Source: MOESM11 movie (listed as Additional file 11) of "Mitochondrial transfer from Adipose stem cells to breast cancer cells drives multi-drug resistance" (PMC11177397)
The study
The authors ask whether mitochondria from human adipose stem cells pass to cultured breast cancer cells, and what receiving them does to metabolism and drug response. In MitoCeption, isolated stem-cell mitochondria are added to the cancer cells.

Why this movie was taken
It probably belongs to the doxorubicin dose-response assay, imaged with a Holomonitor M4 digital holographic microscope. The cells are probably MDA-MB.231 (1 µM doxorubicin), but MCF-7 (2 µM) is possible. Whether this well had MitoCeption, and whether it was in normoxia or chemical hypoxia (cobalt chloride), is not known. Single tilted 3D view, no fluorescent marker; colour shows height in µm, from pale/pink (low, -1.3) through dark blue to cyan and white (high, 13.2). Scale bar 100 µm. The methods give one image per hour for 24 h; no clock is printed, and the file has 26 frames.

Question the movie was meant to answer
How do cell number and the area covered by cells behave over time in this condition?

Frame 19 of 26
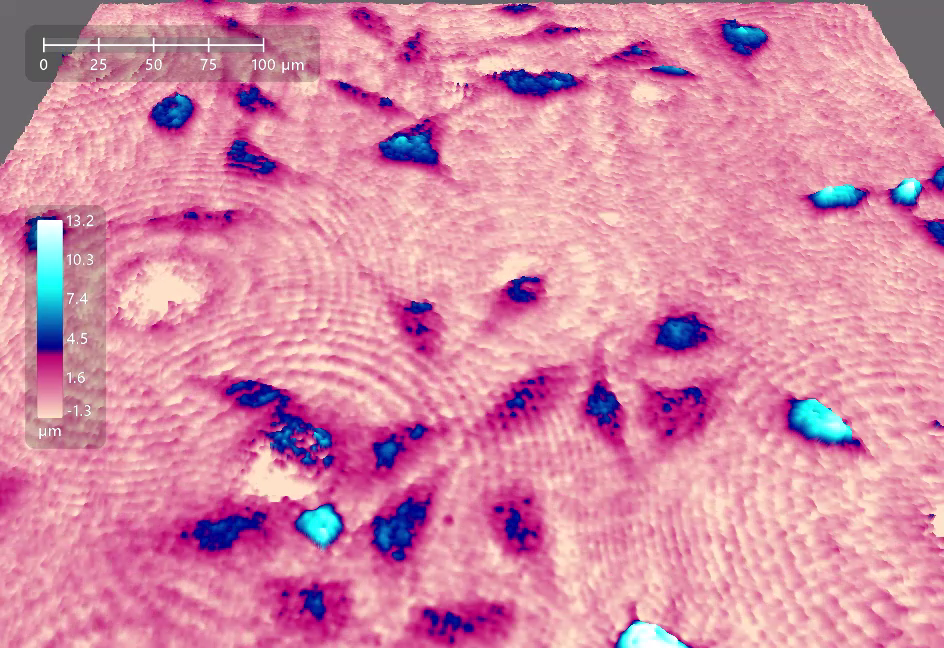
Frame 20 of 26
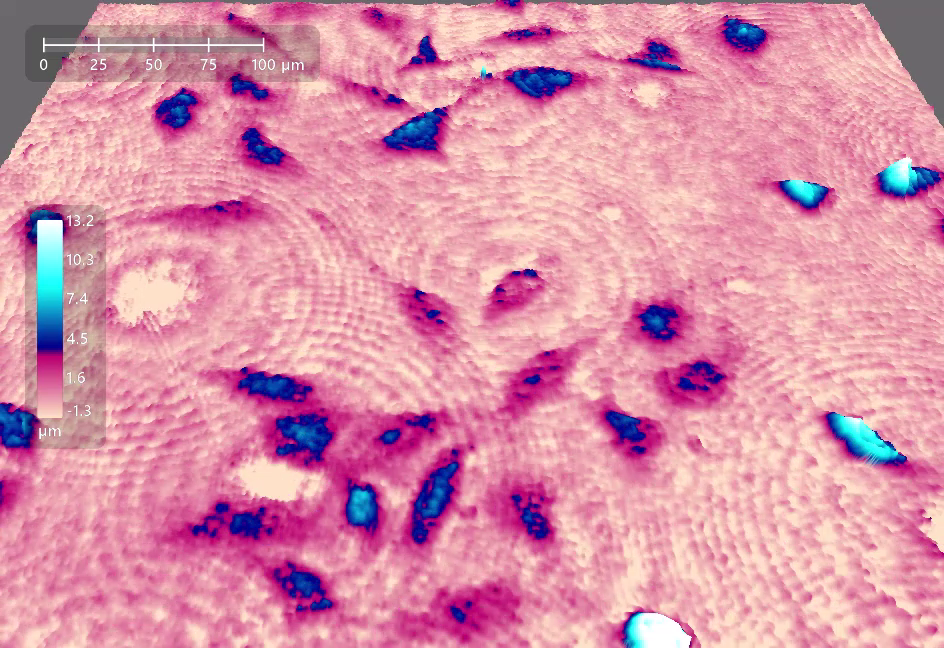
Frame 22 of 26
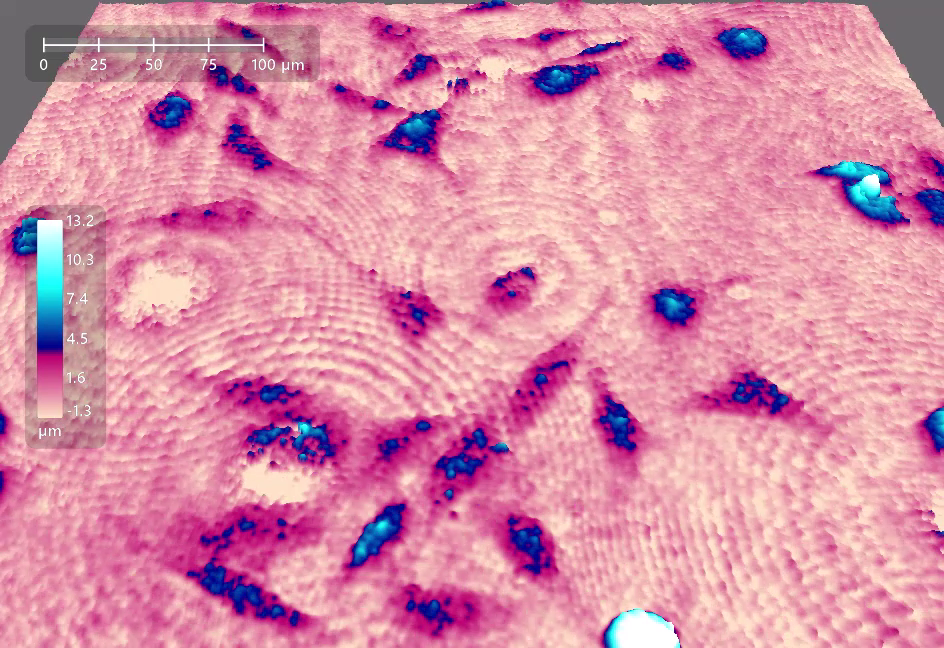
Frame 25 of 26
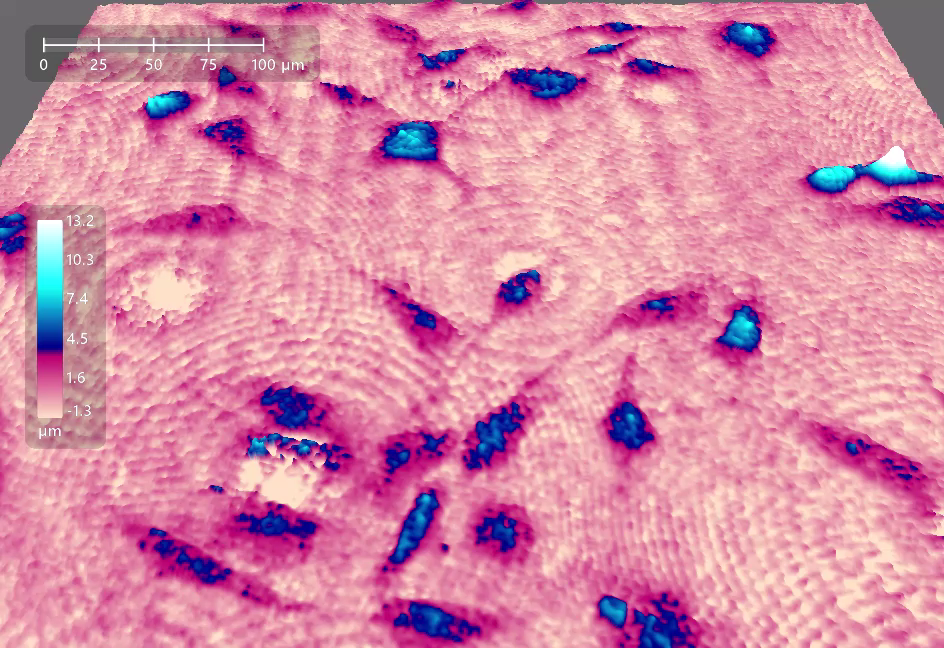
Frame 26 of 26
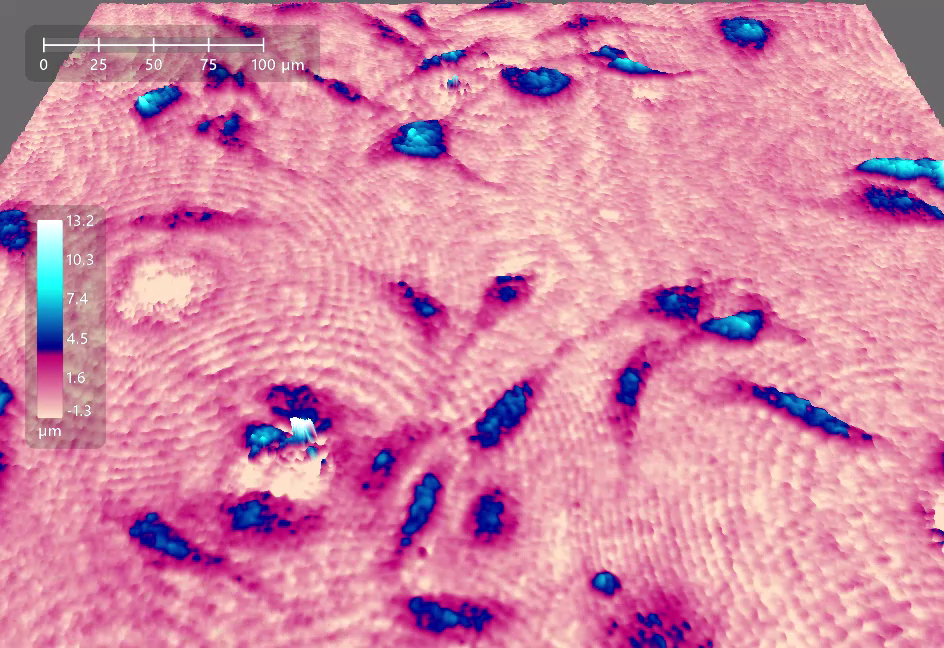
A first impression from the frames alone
Abrupt rounding, a dome held for four frames, then respreading with one small compact body instead of two daughters. Frames: a spread cell reaches the height limit within one frame, stays a smooth dome in frames 19-22, and collapses to a broad body in frame 23. From frame 24 a small body lies beside it, and by frame 26 this is separate, round and still compact. Established: normal mitosis usually takes about an hour, and DNA damage or spindle problems can prolong it and end in slippage or unequal division. Inference: a failed or very unequal mitosis that sheds a fragment (possibly a minicell or micronucleated piece) fits this order better than simple contraction, but an entering cell or debris remains possible.

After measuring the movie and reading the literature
Cell rounds for hours; small body appears beside it
One drug-treated breast cancer cell at the edge of the picture balls up for four frames and flattens again, and a small compact body then lies beside it, but the edge hides too much to tell a failed or lopsided cell division from a small neighbouring cell coming into view.

The tests that would decide this finding could not be run: no DNA marker, no uncut view, no unsaturated mass, hourly sampling. What follows is one event in one cell.

The movie is the doxorubicin assay on MDA-MB-231 cells given stem-cell mitochondria under cobalt-chloride hypoxia: frame 1 matches the MCP H-OX still in Fig. 6d.

The first reader's description holds. A spread cell at the lower edge is 5.6-7.4 µm tall in frames 10-18. In frame 19 it reaches the 13.2 µm display limit and stays a smooth dome through frame 22; saturated pixels go from 0 to 513-1594 and back to 0 in frame 23. Tags at its edge in frame 19 look like retraction fibres, suggesting rounding in place. In frame 23 it flattens with a nub on its left flank. From frame 24 a compact body lies there, and by frame 26 it is separate.

The small body is 7-10 µm wide and about a fifth of the visible volume in frame 24. It does not spread; its relative volume falls from 272 to 172 by frame 26, which suits a dying fragment better than a living daughter. Whether the volumes add up cannot be tested: the border cuts the cell in every frame, and visible volume swings from 377 to 1434 between frames 18 and 22.

Four frames of rounding, then respreading without two visible similar daughters, resembles prolonged mitosis with slippage or very unequal division. This is inference, at about 40%. The main rival is a small independent cell exposed as the large one flattened: in MOESM8 a stack on a spread cell resolves into the flat cell and two small round cells nearby. Free compact bodies are scarce in the present movie, however, where most detections are this body or fringe artefacts. A second daughter below the edge is also possible.

The full sequence was not seen in the three other movies. A comparable dome occurs in the hypoxia well without mitochondria, near the border and with unclear outcome, so there is no basis for linking the event to mitochondrial transfer. No clean symmetric division was found as a positive control.

The passages I read in the source paper report only count and confluence. The kind of event is known: doxorubicin causes aberrant mitosis, slippage and later budding in this line, and cobalt chloride gives giant cells that bud. Only the early time and the label-free view would be new. The observation is confirmed, the mechanism is undecided, and interest is low.

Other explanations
1. An independent small cell or debris hidden below the edge or under the dome, exposed when the cell flattened (about 28%). For: in MOESM8 frames 1-3 a tall stack on a spread cell resolves into the flat cell and two small round cells nearby, at least one of which persists; small compact objects were detected in every movie (7, 5, 16 and 7 detections); a tiny body lies beside the MOESM10 dome in frames 9-10. Against: detections are not distinct bodies; in the main movie 2 of 7 are this very body, 4 lie by the fringe spot that gives false height, and 1 is near the left border, so free bodies of this kind are scarce in this well. The nub first shows on the flank at the moment of collapse, and nothing is seen entering.
2. Ordinary or multipolar division with a further daughter below the edge or within the 43 µm broad body (about 20%). For: cut in every frame; the broad body is as large as a whole neighbour. Against: the small body is a fifth of visible volume and does not spread by frame 26; four frames is long for normal mitosis.
3. Non-mitotic contraction or blebbing that loses a fragment (about 10%). For: the small body shrinks. Against: smooth dome, full respreading.
4. Display or phase-unwrapping artefact, or a floating round cell passing over (about 2%). Against: it lasts four frames with spread cell before and after; fringe-related spikes elsewhere are ragged.

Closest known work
Nearest opened: PMC7215480 (passages). MDA-MB-231 with doxorubicin shows aberrant metaphases, mitotic slippage, polyploidy and, from the end of week 2, budding of small cellular progeny. Same line and drug; differs in being followed over days to weeks with DNA stains. What would be left as new is only a label-free view and a time within 24 h, in one cut-off cell whose mechanism is untested.
PMC9960874 (opened, passages): same system, giant cells budding sub-cells on days 13-18.
PMC4690326 (opened, passages): 300 µM cobalt chloride for 72 h gives giant MDA-MB-231 cells that bud daughters 10-15 days after removal; here 100 µM and 24 h.
PMC4089188 (opened, passages): review of budding and asymmetric division in cobalt-chloride giant cells.
PMC9957731 (opened, passages): time-lapse of asymmetric mitosis in ovarian giant cells.
PMC6721694 (opened, passages): live imaging of multipolar division in heated MGC-803 and MCF-7.
PMC2289843 (not opened, abstract): multipolar mitoses in cancer cells.

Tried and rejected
Stage shift as the cause: shifts of about 4-19 px cannot make a dome. Saturation as the cause: it hides the true dome height, but the rise from at most 6.7 µm (frames 12-18) to the limit is real. Volume conservation as a test of shedding: failed as a test, because visible volume changes from 377 to 1434 with border cut and saturation. Frame-25 watershed: mixed part of the broad body into the small one (ratio 0.47), not used. Compact-object count as a base rate: in the main movie it is mostly this body and fringe artefacts. Search for a clean symmetric division as positive control: none found. MOESM10 ellipsoid dome (frames 21-24) as a division: ambiguous at the border. MCP-specific effect: untestable with one event.

